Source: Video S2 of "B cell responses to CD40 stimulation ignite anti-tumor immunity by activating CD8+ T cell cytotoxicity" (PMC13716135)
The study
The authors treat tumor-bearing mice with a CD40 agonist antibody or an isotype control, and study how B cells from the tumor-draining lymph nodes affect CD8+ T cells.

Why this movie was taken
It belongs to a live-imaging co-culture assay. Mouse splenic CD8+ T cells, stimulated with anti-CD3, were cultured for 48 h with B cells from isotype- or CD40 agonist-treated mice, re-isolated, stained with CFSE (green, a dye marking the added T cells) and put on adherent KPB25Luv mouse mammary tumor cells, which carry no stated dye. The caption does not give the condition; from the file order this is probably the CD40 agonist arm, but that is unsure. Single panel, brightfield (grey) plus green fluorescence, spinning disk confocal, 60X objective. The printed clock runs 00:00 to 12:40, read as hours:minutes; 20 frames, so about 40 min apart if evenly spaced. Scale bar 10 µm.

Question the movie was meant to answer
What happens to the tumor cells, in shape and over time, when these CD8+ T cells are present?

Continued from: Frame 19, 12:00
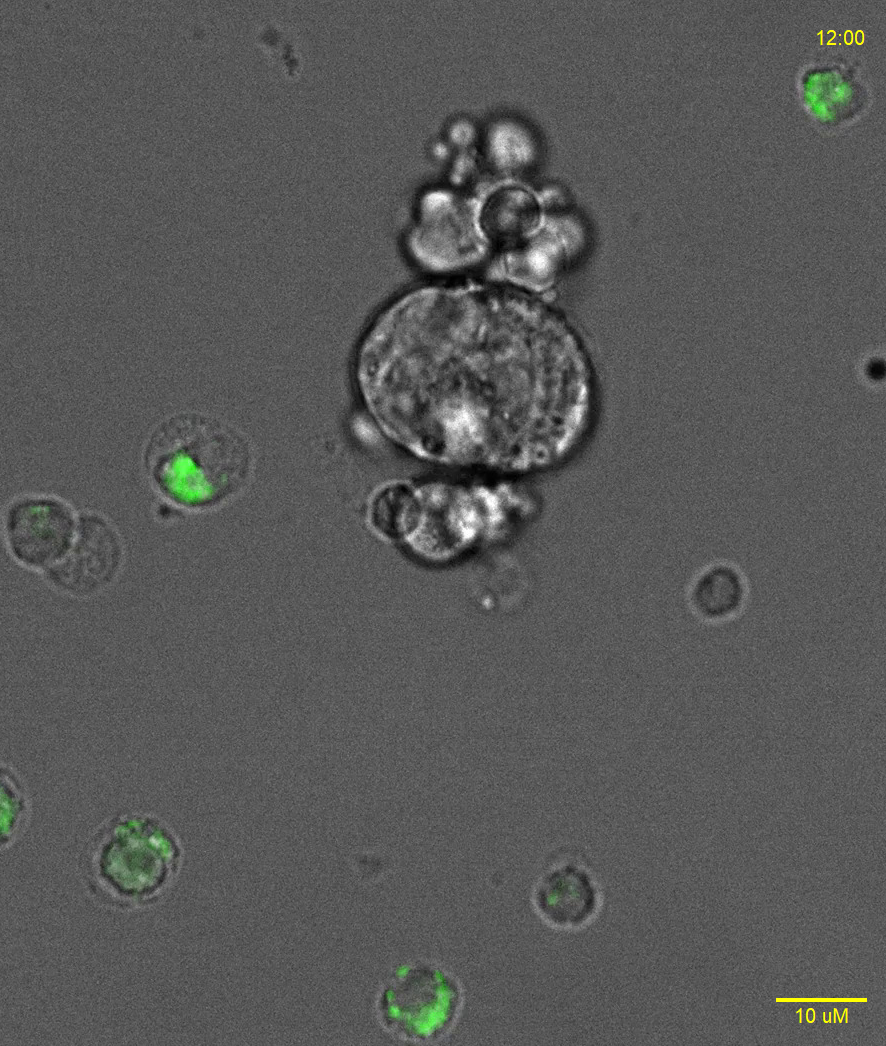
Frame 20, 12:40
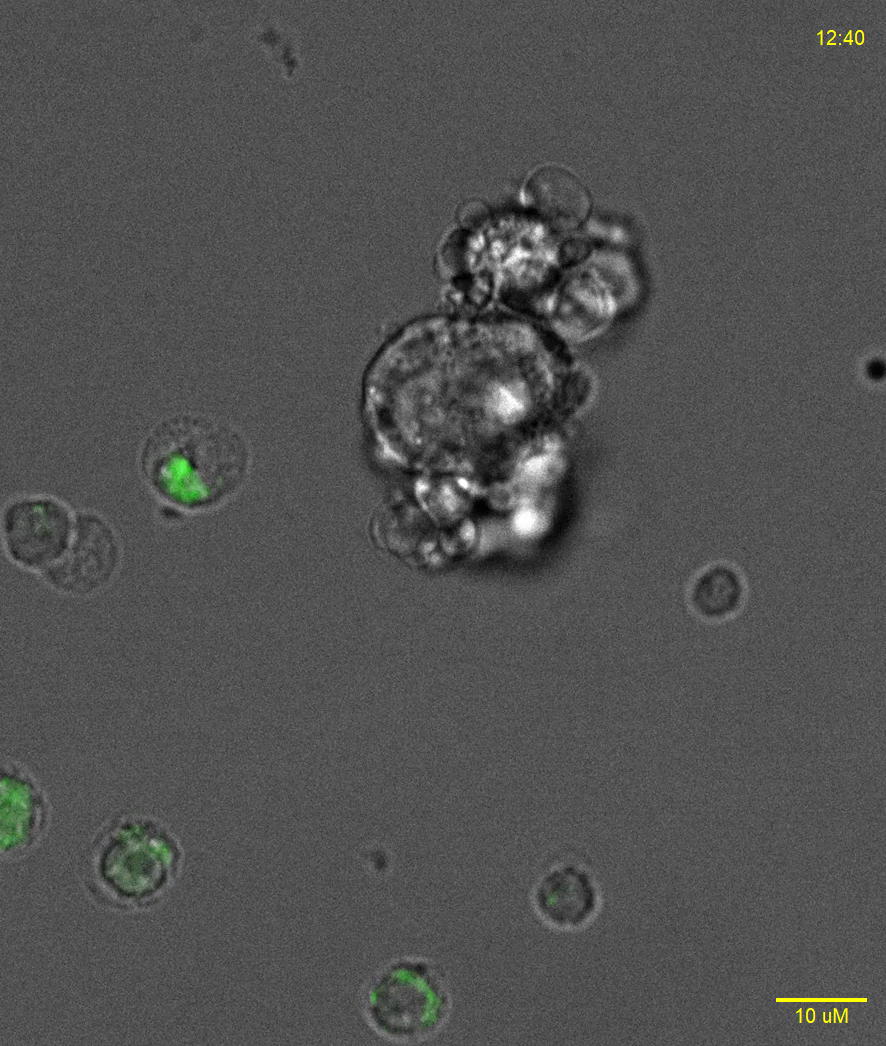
The tumor island ends the movie as a detached cluster of dying and possibly surviving cells, with its dead parts moving toward membrane failure. The upper fragments now show a granular, refractile core ringed by pale, thin-walled blisters, one about 7 µm wide, and similar pale vesicles lie below. Such clear swellings suggest water entry through failing membranes, as in secondary necrosis, although the cluster has also shifted or rolled, bringing different parts into focus.

The central body has a smaller visible outline, about 23 by 17 µm, and again has a thin-walled bulge on its outer flank, where the lobe lay at 11:20. Its lower border is obscured by a bright mass above focus, either displaced fragments or a fresh bleb. It may be starting to die, but has not visibly lysed; a returning bulge alone does not tell a living cortex from apoptotic blebbing.

No CFSE-positive T cell touches the cluster. Over 12 h, tumor cells spread, retracted, rounded and partly fragmented, but this movie alone cannot attribute that to T-cell killing.

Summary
CD3-activated CD8+ T cells can kill by delivering perforin and granzymes across a synapse, through Fas ligand, or by cytokines acting over distance. Here, KPB25Luv tumor cells started as an attached, spread island, about 70 µm from tip to tip with its protrusions, and CFSE-bright T cells lay beside it (00:00). The island then remodeled actively: after 01:20 it spread a thin sheet toward a T cell, and by 04:40 it had pulled the sheet in. By 06:40 it had lost most of its grip and contracted into an ovoid of about 26 by 32 µm, as actomyosin tension overcoming adhesion would produce. Blebs erupted by 07:20, and the lower end was fragmenting by 08:40, the upper body by 10:00. This probably means apoptosis of at least two cells. Pale, swollen vesicles at 10:00 and 12:40 suggest later membrane failure. The central body was still bounded at 12:40, its viability unclear. Many T cells blistered and probably died too.

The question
The tumor cells went from spread and attached, through remodeling, to rounding (06:40), blebbing (07:20 to 08:40) and partial fragmentation (10:00 to 12:40). T cells touched the island before, but not throughout, its breakup. One, probably the same throughout, lay at its edge from 00:00 to 04:40 while swelling and probably dying. A second small round cell sat on the opposite edge from about 03:20 and was CFSE-positive at 05:20 and 06:00, so contact ended at most 80 minutes before blebs were seen. In melanoma models, death followed CTL binding by 1.8 ± 1.5 h, and sublethal hits from several T cells add up (PMC8410835), so contact killing fits the timing but is not shown.

The companion movie (Video S1, condition not given to us) is a useful comparison. Its larger island stayed flat and attached for the same 12:40, although CFSE-positive cells sat on it or at its edge from 02:40 to the end. Culture or light stress common to both is therefore a less likely sole cause, and contact alone is not enough to kill. It remains one island each, differing in size and spreading at the start. Without the identified arms, tumor cells alone, more islands and a death reporter, neither killing nor a CD40 agonist effect can be assigned.

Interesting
First, T cells seem to die by swelling. The cell at the tumor edge grew from about 8 to 11 µm by 02:40, its dye-filled cytoplasm bulging to one side, then became small and granular with a clear blister by 04:00. Other cells carried dye-filled blisters early (01:20 to 02:40), while clear ones were common by 04:00. CFSE binds proteins (PMC6446909), so water may first push labeled cytoplasm into the blister and the protein then escape when the membrane fails. The route is unknown; CFSE detection also changed at 04:00, so brightness before and after cannot be compared. T cells in Video S1 also turned patchy, so the tumor's death is not needed. Test with propidium iodide, annexin V, and caspase or necroptosis inhibitors, with and without tumor cells.

Second, the island contracted as a unit by 06:40, but its parts then broke up at different times. Cell contacts may have coordinated the rounding, while each cell reached its death threshold separately. Confidence is moderate, because cell borders are unclear. In other systems, caspase cleavage of ROCK1 is needed for forceful apoptotic contraction and blebbing (PMC8087448). Test with membrane and caspase-3 reporters, plus ROCK inhibition.

Third, tumor fragments became pale, swollen vesicles within a few hours of blebbing. Caspase-3 or granzyme B can cleave gasdermin E in other cells, causing lysis (PMC10830654); that is a guess here. Test with gasdermin E knockout and dye entry.

